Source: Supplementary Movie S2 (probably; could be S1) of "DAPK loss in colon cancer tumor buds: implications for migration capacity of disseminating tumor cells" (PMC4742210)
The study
The authors examine death-associated protein kinase (DAPK), a cytoskeleton-associated kinase, in colorectal cancer tissue, and change its level in human colon cancer cell lines to test its role in migration, invasion and growth.

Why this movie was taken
It is one of a pair comparing gap closure by HCT116 cells with normal DAPK (HCTwtDAPK) and HCT116 cells with stable lentiviral shRNA knockdown of DAPK (HCTshDAPK). The file has no caption or label, so which of the two lines is shown is unsure. Cells were grown to a confluent layer around a culture insert; after 24 h they were treated with mitomycin C (10 ng/ml) to prevent proliferation and the insert was removed, leaving a cell-free gap of about 500 µm. Single panel, phase contrast, no fluorescent marker. The methods state one image every 10 min over 60 h; the file has 401 frames, so the exact span is unsure. No clock or scale bar is visible in the frames supplied.

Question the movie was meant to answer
How do the cells at the two edges behave over time, does the gap change in width, and do cells move singly or in groups?

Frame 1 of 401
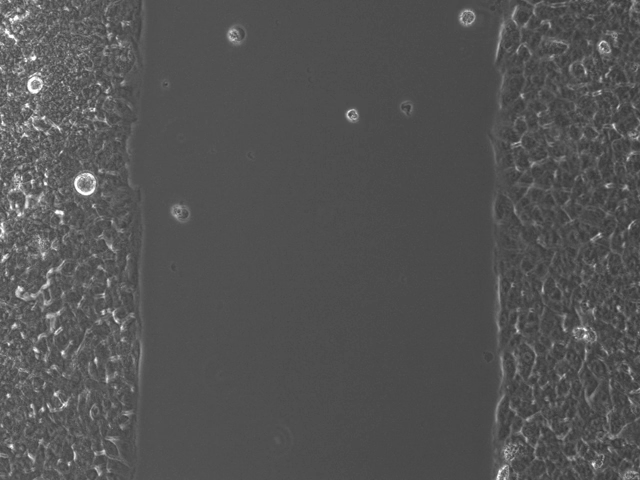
Two confluent sheets of HCT116 colon carcinoma cells face each other across bare substrate, just released from the walls of the culture insert. These epithelial cells are held together by cell-cell junctions and gripped to the dish by integrin adhesions. In other epithelia, a newly free edge loses contact restraint: border cells polarise, extend actin-driven lamellipodia and pull on followers through cadherin junctions, while myosin contractility sets how well the group holds together. DAPK, a calmodulin-regulated kinase that can phosphorylate myosin light chain, could act on that balance. Mitomycin C should limit division, so closure would mainly reflect movement and spreading. Whether these cells have normal or depleted DAPK is not known.

At this point migration has not visibly begun. Both margins are nearly straight, still moulded by the insert, with only a narrow, thin rim in places and no leader cells or fingers. Behind the right margin, cells pack as a polygonal mosaic; the left sheet looks more crowded and granular, perhaps partly piled up, so the two sides may not start equally. The few round, phase-bright cells in the gap are unspread and isolated, probably detached or dying cells left by insert removal rather than migrants. Rounded cells over the sheets could be loosely attached, dying or mitotic.

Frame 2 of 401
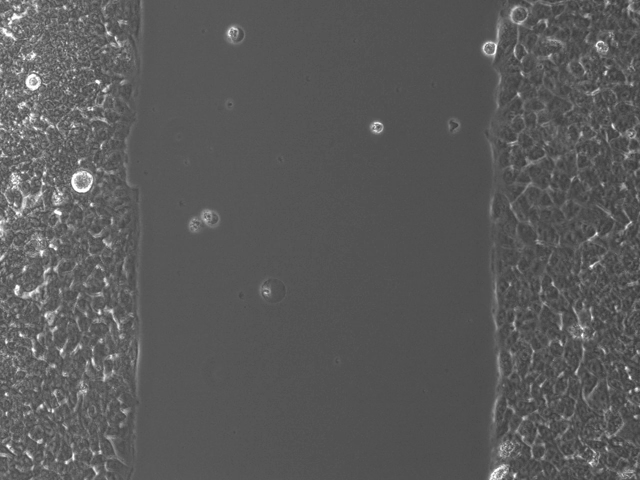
The two sheets have not yet begun to close the gap. Each margin keeps the contour left by the insert, down to the small step in the left border, and the width between them is unchanged. No border cell has put out a broad lamellipodium. That fits the lag known from other epithelia, where edge cells need time to polarise and build new adhesions. Within the sheets, cells keep their neighbours while the bright borders between them shift slightly. This is probably small contractile shape changes, though a focus change could contribute.

The round cells in the gap support the earlier reading that they are detached. Several have moved by different amounts and new ones have appeared, without any spreading or protrusion, so they are most likely drifting or settling in the medium. One newcomer is a pale, swollen sphere with its granular contents pushed to one side, suggesting a blebbing, dying cell. One near the upper left margin barely moved and may be weakly attached.

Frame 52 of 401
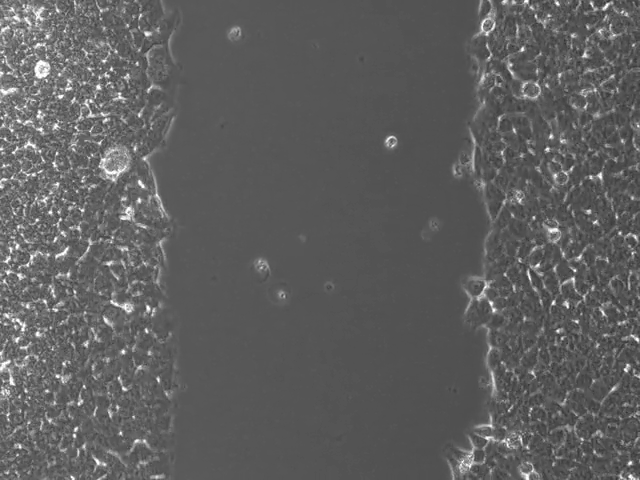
The two sheets have left the lag phase and now advance as connected groups, narrowing the gap by about 15%. Progress is slow at first, with only a few percent gained by frame 20, and clearer later in the interval. The left sheet contributes more, about 44 µm against 32 µm if the starting gap is 500 µm, and its inherited step smooths out early before its border becomes scalloped as some stretches outpace others. Border cells there have flattened and enlarged, so they are probably extending lamellipodia and gripping fresh substrate while junctions restrain them. A large rounded body on that sheet travels toward the gap by a similar distance, perhaps carried by moving cells beneath it.

The right sheet advances less evenly. One small group midway along the margin and another at its lower end push ahead, the latter with pointed protrusions, yet both remain joined to the sheet. They may be early leader groups. No border cell has clearly escaped alone. Several rounded gap cells have now settled in place but still have not spread, so they contribute nothing to closure.

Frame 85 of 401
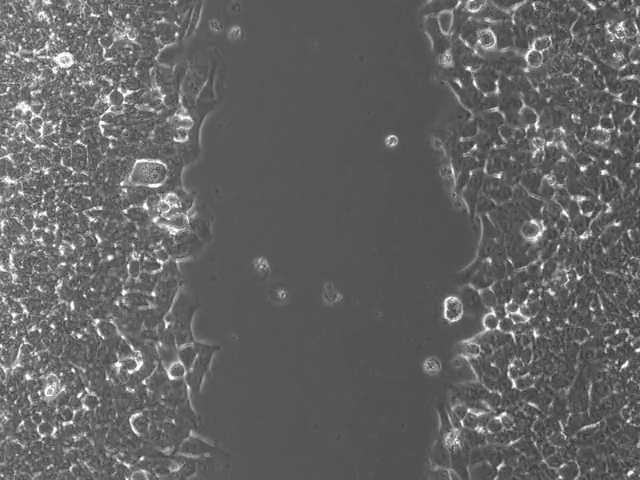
The two sheets keep closing the gap as coherent groups, narrowing it by roughly another fifth. Both fronts advance fairly steadily, the left at about 9 µm/h and the right at about 7 µm/h at the nominal frame interval, so the right now contributes nearly as much. Border cells have spread into broad, thin lamellae with pointed corners joined by smooth inward arcs. This shape suggests that adhesions and protrusions hold the corners while actomyosin tension spans the arcs. A bay on the right margin lags while its neighbours advance, so forward drive is local, yet followers remain joined.

The middle group on the right, earlier a candidate leader, falters: cells there round up, and one now lies just beyond the margin as a bright, unspread body. It could be dying, detaching or in mitosis, but it is not a crawling single migrant. More rounded cells, some paired, also appear within both sheets; mitomycin damage or residual division could explain them.

The large body on the left sheet flattens and becomes angular while moving forward, so it is probably a large cell integrating into the sheet rather than passive cargo.

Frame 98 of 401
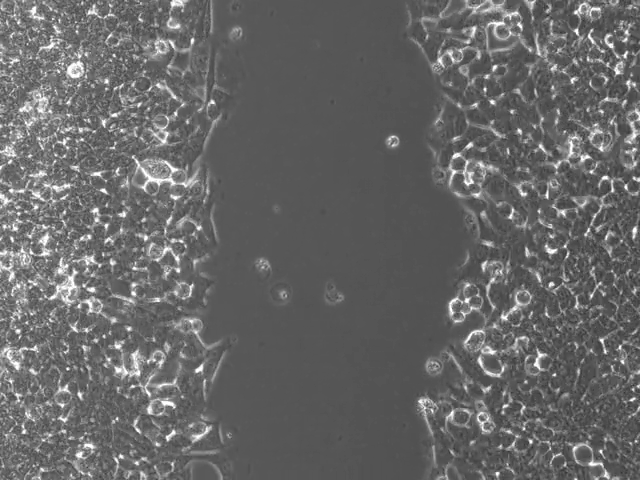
The sheets close the gap by about another 9% while many cells in both, especially near the right margin, are rounding up. The fronts still advance as joined groups. The right front gains most along its upper and lower stretches, while its bay fills only slightly. On the left, which gains somewhat more, several scallops merge into a longer, smoother arc, probably where actomyosin tension evens out neighbouring border cells.

The bright body just beyond the right margin stays whole at first and lengthens, then splits into two and later about three lobes. A neighbour rounds up against it and splits in two, so together they form a tight cluster of about five smooth, round cells. The earlier alternatives of dying or detaching now look less likely than mitosis of two adjacent cells, one perhaps multipolar, although apoptotic fragmentation is not excluded. A similar cluster farther up this margin also begins with two neighbours rounding separately. If these are divisions, mitomycin has not fully blocked proliferation. Rounded cells lose spread area and grip, so they should locally interrupt the drive forward.

The large left cell narrows to a lens as small round cells appear against it. No border cell crawls off alone.

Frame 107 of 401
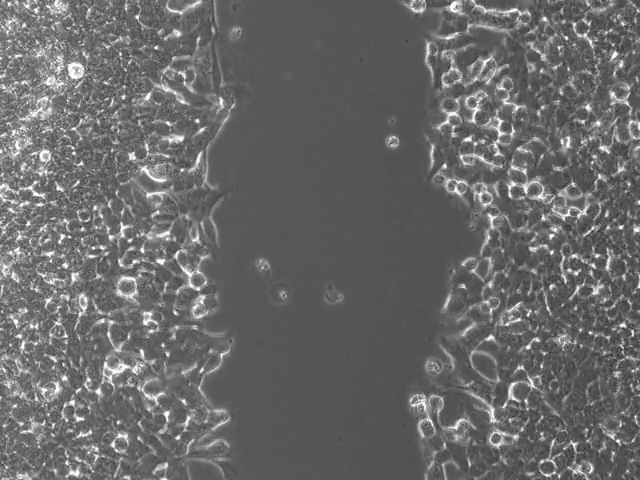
Border cells are cycling between rounding and respreading, so closure slows to about half its earlier rate: the gap narrows by only about 3%, and the right front as a whole nearly stalls while the left gains a few micrometres. The cluster at the right margin soon flattens into angular cells that rejoin the edge and carry that stretch forward. This strongly favours division of the two adjacent cells, one perhaps multipolar, over apoptotic fragmentation, suggesting that mitomycin did not fully arrest the cells.

The upper right sheet then develops many rounded cells, several paired. Its border thickens and gains no ground, and the bay above the respread cells deepens as a thin rim there gives way to a chain of small round cells. Cells entering mitosis probably weaken their integrin grip, although damage-induced rounding remains possible for some.

On the left, a border cell rounds up and then respreads into a pointed corner ahead of its neighbours, while the small cells against the lens-shaped one also flatten. Lower scallops advance by protruding corners. Followers stay attached, and the isolated gap cells remain unspread.

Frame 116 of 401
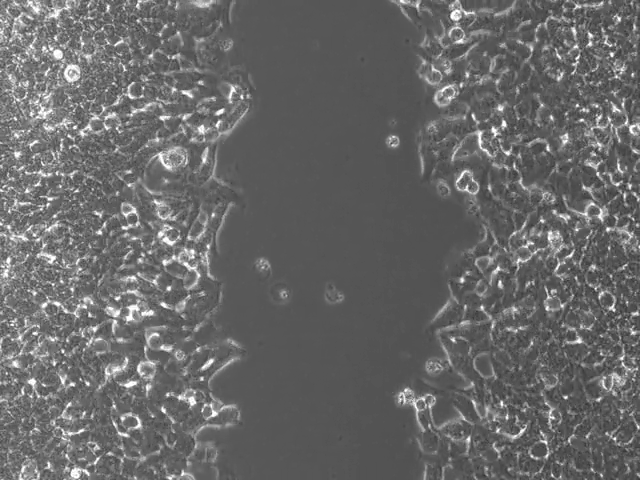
The sheets regain forward drive as rounded cells respread, and the gap narrows by about 6%. The upper right sheet sheds most of its rounding early, returning to flat, angular cells, and its border then gains ground. Such quick, widespread recovery favours mitotic rounding over lasting damage, though a tight three-lobed cluster, to which a small neighbouring body contributes, leaves abnormal division possible. On the left, a border cell rounds, holds a dark bar across its middle, probably a metaphase plate, and within about two frames becomes two round daughters that flatten back into the edge. That division is seen through to its end, so mitomycin arrest is clearly incomplete.

The upper left front swells into a broad bulge, with elongated followers behind it lining up toward the gap. They are probably being pulled through junctions as a multicellular stream. The middle right group extends a sharp corner, while the bay above stays almost unfilled.

The large left cell rounds into a granular sphere beside a clear, thin area, which weakens my earlier view that it was settling into the sheet. No border cell crawls off alone.

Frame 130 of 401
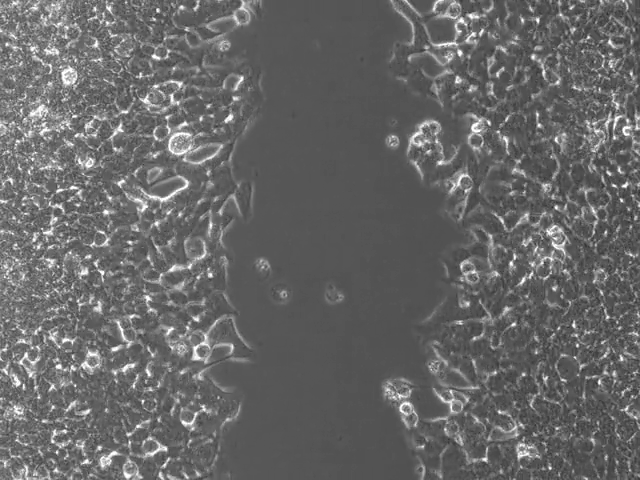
The sheets keep closing the gap together, narrowing it by about a tenth, while cells round up and openings appear behind their fronts. The left front does most of the work, gaining about as much along its whole upper and middle length as the uppermost right stretch, where flat, respread border cells reach forward. Farther down on the right, the bay that had stayed unfilled fills in slightly. Above it, a flattened stretch of border retracts as its cells round one after another, one of them splitting in two, and gives way to a ring, then a grape-like cluster, leaving a notch. Near-synchronous division of neighbours is likely, given the earlier clusters that respread, but detachment or death is possible until these cells flatten.

Smooth, bright-rimmed clear patches appear or widen late behind both fronts. They are probably holes exposing substrate, opened where forward pull outstrips junctions or cells contract, though very thin lamellae could look similar. The large left cell stays a granular sphere, too long-lasting for the quick rounding seen elsewhere, so arrest or damage is plausible.

On the left, pointed border cells still lead joined followers; none escapes alone.

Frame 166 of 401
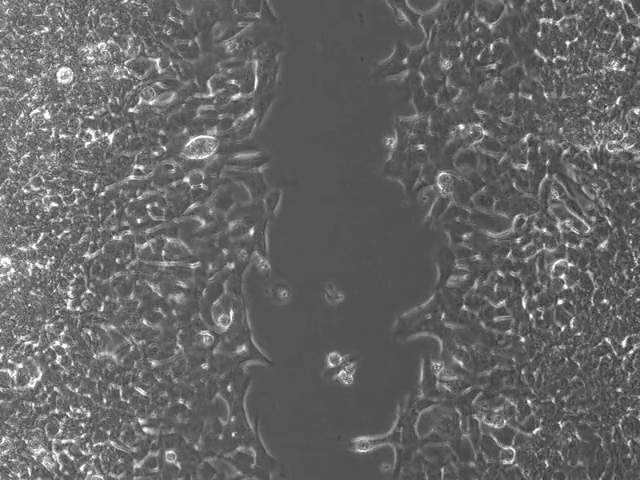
The fronts stay mainly collective, narrowing the gap by about a quarter, but the right edge now releases a small breakaway group. The cluster at its lower margin separates early, then moves roughly 70 µm into the gap. It is probably one thin, spread cell with pointed ends that crawls on the substrate, carrying a round cell and a coarse granular mass that stays unspread and may be dying. Weakened junctions are a possible cause of its release. Just below it, another cell pushes out but stays tethered by a long neck, so it is still pulling on its followers.

The grape-like cluster at the upper right flattens soon after the interval begins and its stretch advances, favouring division over death. The large clear patches on the left shrink and disappear as cells move together, so openings behind the front can reseal, although a smaller one opens lower along that front. Followers there lengthen and align toward the gap, strengthening the idea of pull through junctions. The large granular cell becomes oval along this same axis and travels forward, perhaps stretched or carried by its neighbours.

The right bay still lags behind a sharp corner flanked by smooth, probably tensioned arcs. The fronts reach two unspread gap cells.

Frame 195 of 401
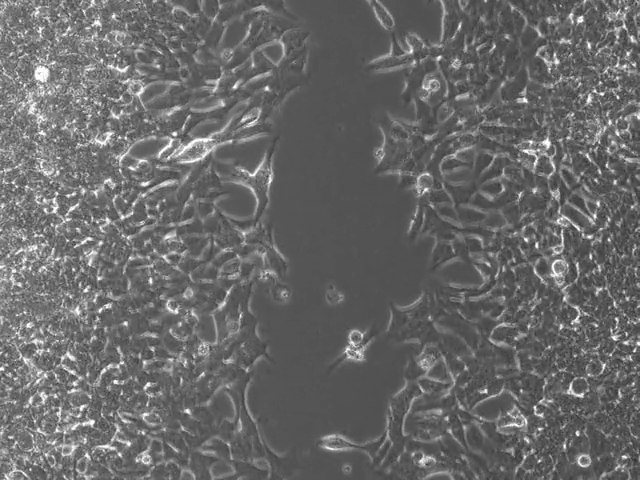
Both sheets keep advancing, narrowing the gap by about 15%, but their cohesion is weakening behind the fronts. On the left, an early opening grows into a large, smooth-rimmed hole, and a second opens beside it later. The upper left bulge moves well ahead while the stretch beside these holes gains little, so forward pull may be outrunning junctions and the supply of follower cells. A flat border cell there rounds into a small, textured body held by fine fibres, a separate follower shortens beside it, and both end as a branched strand between the holes. No division is seen, so retraction or damage is as likely. The large granular cell hardly moves but tapers into a spindle, which favours stretching over active migration.

At the upper right, a two-armed border cell contracts into a beaded chain of round bodies, perhaps a division. The outermost flattens into a spindle and almost parts from the sheet, a thread apart from it. A pointed border cell just below it lengthens. The lower tethered cell advances but keeps its trailing neck. The breakaway group turns back toward the right sheet, extending long, thin processes without rejoining. Its carrier cell therefore crawls, but with little directional persistence.

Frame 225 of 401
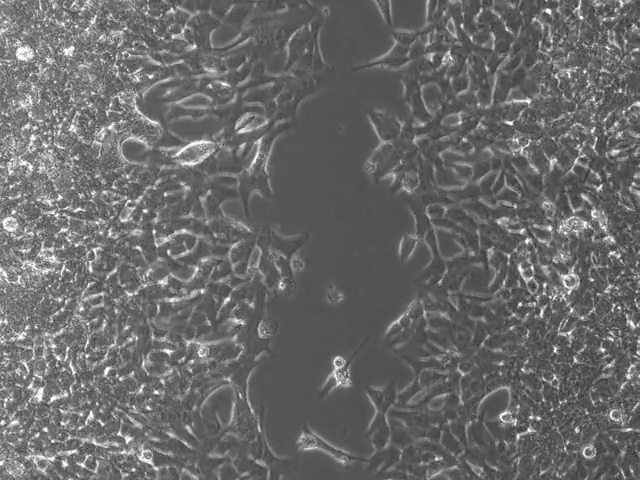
The two fronts now nearly meet at the top, and the gap narrows by roughly an eighth as cells from both sides reach forward. The upper left bulge draws into a fine point and the pointed right border cell extends a long process toward it, leaving about 30 µm of bare substrate between them; no contact is visible. Farther down, a pointed left border cell pushes out, and the old right bay partly fills.

Openings behind the left front diverge. The two beside the branched strand shrink early as cells spread and crowd in, while those around the large granular cell widen or round up. Their smooth, curved rear rims suggest actomyosin tension in followers that fail to keep pace. The granular cell stays put, probably anchored or damaged.

The breakaway group's long process seems to touch the right margin midway, then the group moves away again, so it does not rejoin. The tethered cell advances on a stretching neck. On the right, round border cells appear late, and that stretch is flat again by the end, consistent with division.

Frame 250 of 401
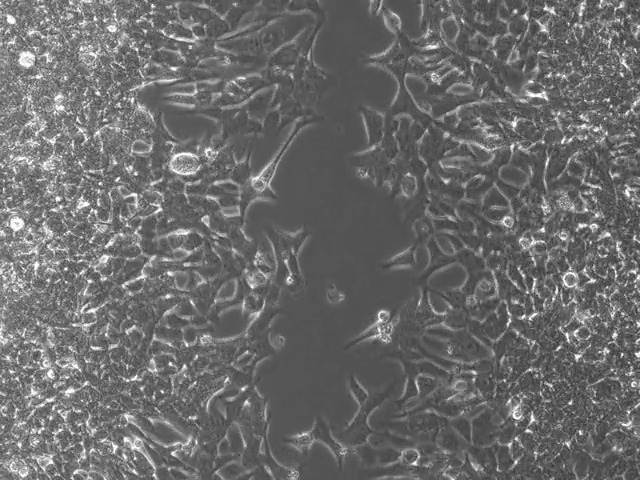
The two sheets narrow the gap by about 15%, mainly on the right and toward the lower end, while cells elsewhere mostly redistribute tension and adhesion. At the top the expected bridge does not form: the facing points stay about 25–30 µm apart at their closest without visible contact, then the right cell's process shortens.

On the left, a border cell below the bulge is drawn into a long, straight strand joining the two parts of the front, probably under tension. Behind it, the round opening beside the large granular cell shrinks to a small pocket, and that cell loses its tapered ends and becomes oval. This supports passive stretching, now relaxing, rather than active migration. The opening above it persists.

The breakaway group returns to the right margin, its spread carrier cell trailing a long process that later shortens, and it now seems to touch the sheet. The tethered cell's neck gives way to a spread, angular body, probably with firmer adhesions. On the right, a border cell slips its attachment and for about ten frames lies alone as a spindle with bare substrate behind it, the first clear single-cell escape, before fine threads link it to the margin again.

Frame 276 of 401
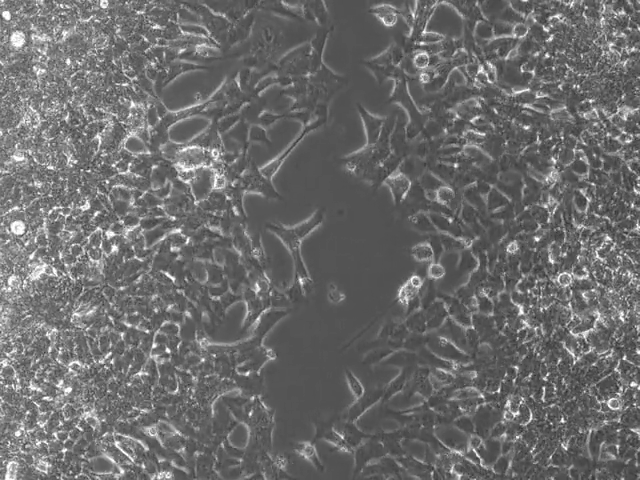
The two sheets narrow the gap by about an eighth, mostly at the upper left bulge and the lower right margin, while cells that leave the right sheet fail to stay away. The spindle there separates again early and extends a long process into the gap, then backs up to the margin and shortens into an oval. The border cell just behind it then rounds up against it, so the two rounded cells there at the end are neighbours rather than daughters. The breakaway group also withdraws and rounds up at the margin, leaving a long, thin process in the gap, probably a retraction fibre still gripping the substrate.

On the left, the branched border cell stretches into a three-armed bridge over open space, still anchored to the sheet. Behind the bulge, slits between elongated followers merge early into a large oval hole, while the opening below narrows to a lens, suggesting that tension is redistributed. The granular cell loses its smooth oval outline late beside small bright cells; respreading or damage are both possible.

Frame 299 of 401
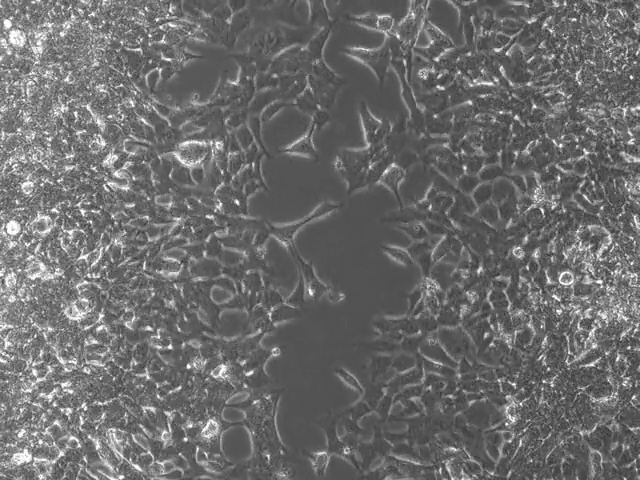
The fronts gain perhaps a tenth overall, but the clearest advance is a late reach across the gap by the branched left border cell. Its upper arm lengthens into a thin process that meets, or almost meets, a point from the right sheet, partly enclosing a pocket of bare substrate. Whether a stable cadherin junction forms is unknown. Above it, the long straight strand shortens into a compact, angular cell bordering a round opening, probably as contraction redistributes tension.

On the right, the cell that had rounded behind the former escapee respreads into a strand within the first few frames, and the escapee becomes a pointed protrusion joined to the margin. The breakaway group's trailing fibre disappears, so it has apparently let go and the group has rejoined. Its carrier cell merges with the border, but the coarse granular mass it brought stays unspread there, consistent with dying cells or debris.

Behind the left front, the lens-shaped opening seals and a lower bay shrinks, while other holes persist or become divided by strands. The granular cell tapers, then regains a smooth rounded outline, arguing against its breakup, although damage remains possible.

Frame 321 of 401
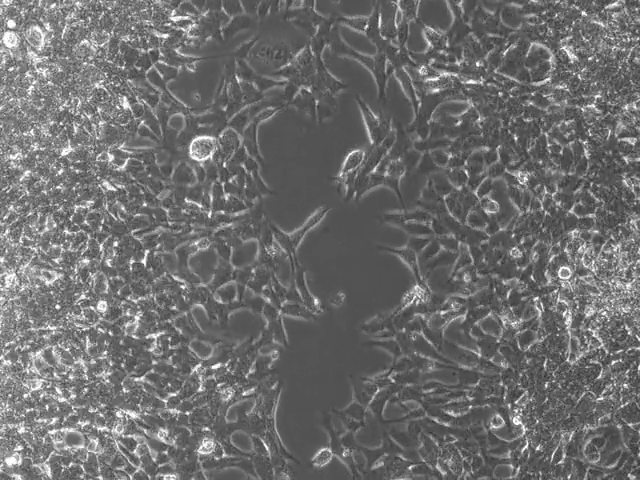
The fronts are joining at the top but losing links lower down, so net closure is only a few percent. Cells now span the uppermost gap and divide it into small pockets, more firmly than the earlier close approaches there, probably with junctions between the two sheets.

Below the left bulge, the compact border cell loses its lower left attachment early and grips the right-hand group instead, so the round opening merges with the bay below. It then bridges the two sheets until, within a single frame near the end, it lets go of the left bulge and recoils into a bright oval on the right margin. The branched left cell's arm, which had held its reach until then, snaps back in that same frame and bare substrate reappears. The two links probably shared one load, and neither junction could bear the pull.

The right sheet's lower pointed protrusion rounds up, then withdraws into the margin. Behind the left front, the large lower hole shrinks while others open or widen. The large granular cell contracts into a bright sphere, probably losing adhesion; late mitotic arrest or death are both possible.

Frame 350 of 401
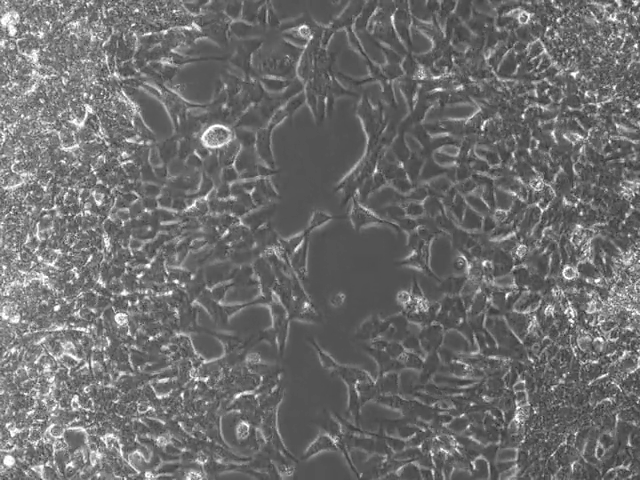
The two sheets are now closing the gap from several crossing points, which divide it into separate pockets as its open area shrinks by about a fifth. The bright oval cell on the right margin first rounds into a sphere, then within a few frames flattens into a long edge cell, arguing against death. The tip of its group then meets the branched left cell's renewed upper arm. This link lasts most of the interval but is drawn out to a fine thread by the end, so a stable cadherin junction remains unproven.

At the lower end, a rounded cell respreads into an angular body spanning the narrow gap. Just above, a right-sheet cell extends a pointed protrusion toward the left. The upper join holds, and its cells elongate along the gap, probably under tension.

Behind the left front, some holes shrink while a slit near the granular cell widens, so pull still outruns cohesion locally. That cell stays rounded and becomes oval, making normal mitosis unlikely and prolonged arrest or damage more plausible.

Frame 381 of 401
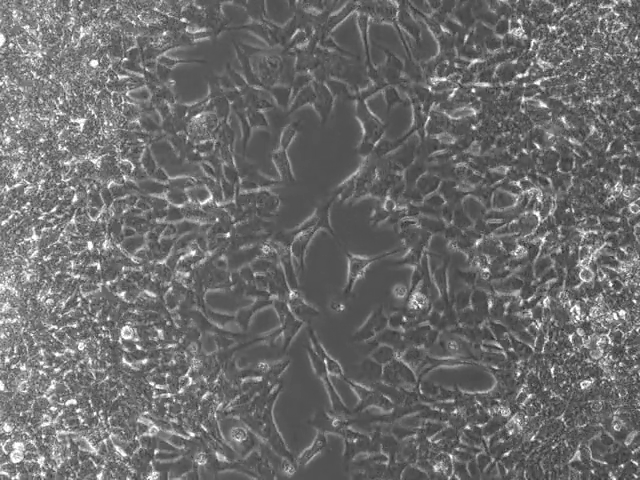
Links between the two sheets break and re-form, and on balance the open gap shrinks by about a sixth and divides into smaller pockets. The thin middle link parts within the first few frames. The cell at its right end then slips off the right sheet into the pocket below and becomes three-armed, held by fine threads on several sides. Meanwhile the branched left cell's upper arm turns upward and by about frame 373 reaches the right sheet, forming a smooth, continuous diagonal border that makes cadherin junctions more plausible. Lower down, the right sheet's pointed protrusion meets, or nearly meets, the left margin.

Cohesion behind the right front fails locally: slits between stretched followers abruptly merge into a large oval hole, then change little, suggesting a new tension balance. Other openings widen near the upper join, offsetting some closure.

The granular cell stays rounded at first, then quickly loses its bright rim and becomes a flat granular disc. Renewed spreading or lysis could explain this. A cell at the upper left edge rounds, seems to divide and respreads, so proliferation probably still contributes.

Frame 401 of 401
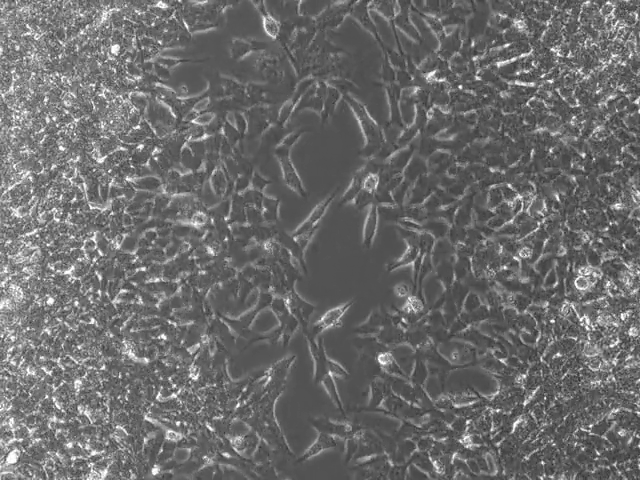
The gap ends unclosed and even reopens slightly, by under a tenth, because cells spanning it lose attachments faster than others form them. The three-armed cell lets go of its upper and right anchors early, becomes a lone spindle carrying the unspread gap cell it had met, and moves toward the lower left crossing, so the pockets it divided merge. The diagonal border thins to a stretched spindle whose link to the right sheet has broken or become very fine by about frame 396, so its junctions probably could not bear the pull.

Struts across the upper right opening also give way, while the oval hole behind the right front begins to fill as its rim becomes fringed, probably with new protrusions. A cell at the top rounds, then stretches into a spindle. Another near the lower right margin stays round for about two hours and becomes lobed in the last frames; division and blebbing are both possible. The granular cell spreads thin and fades until it can no longer be distinguished, so spreading and lysis both remain possible.

Over the whole movie, movement is mainly collective, with brief single-cell escapes; whether DAPK explains the loose cohesion cannot be judged here.

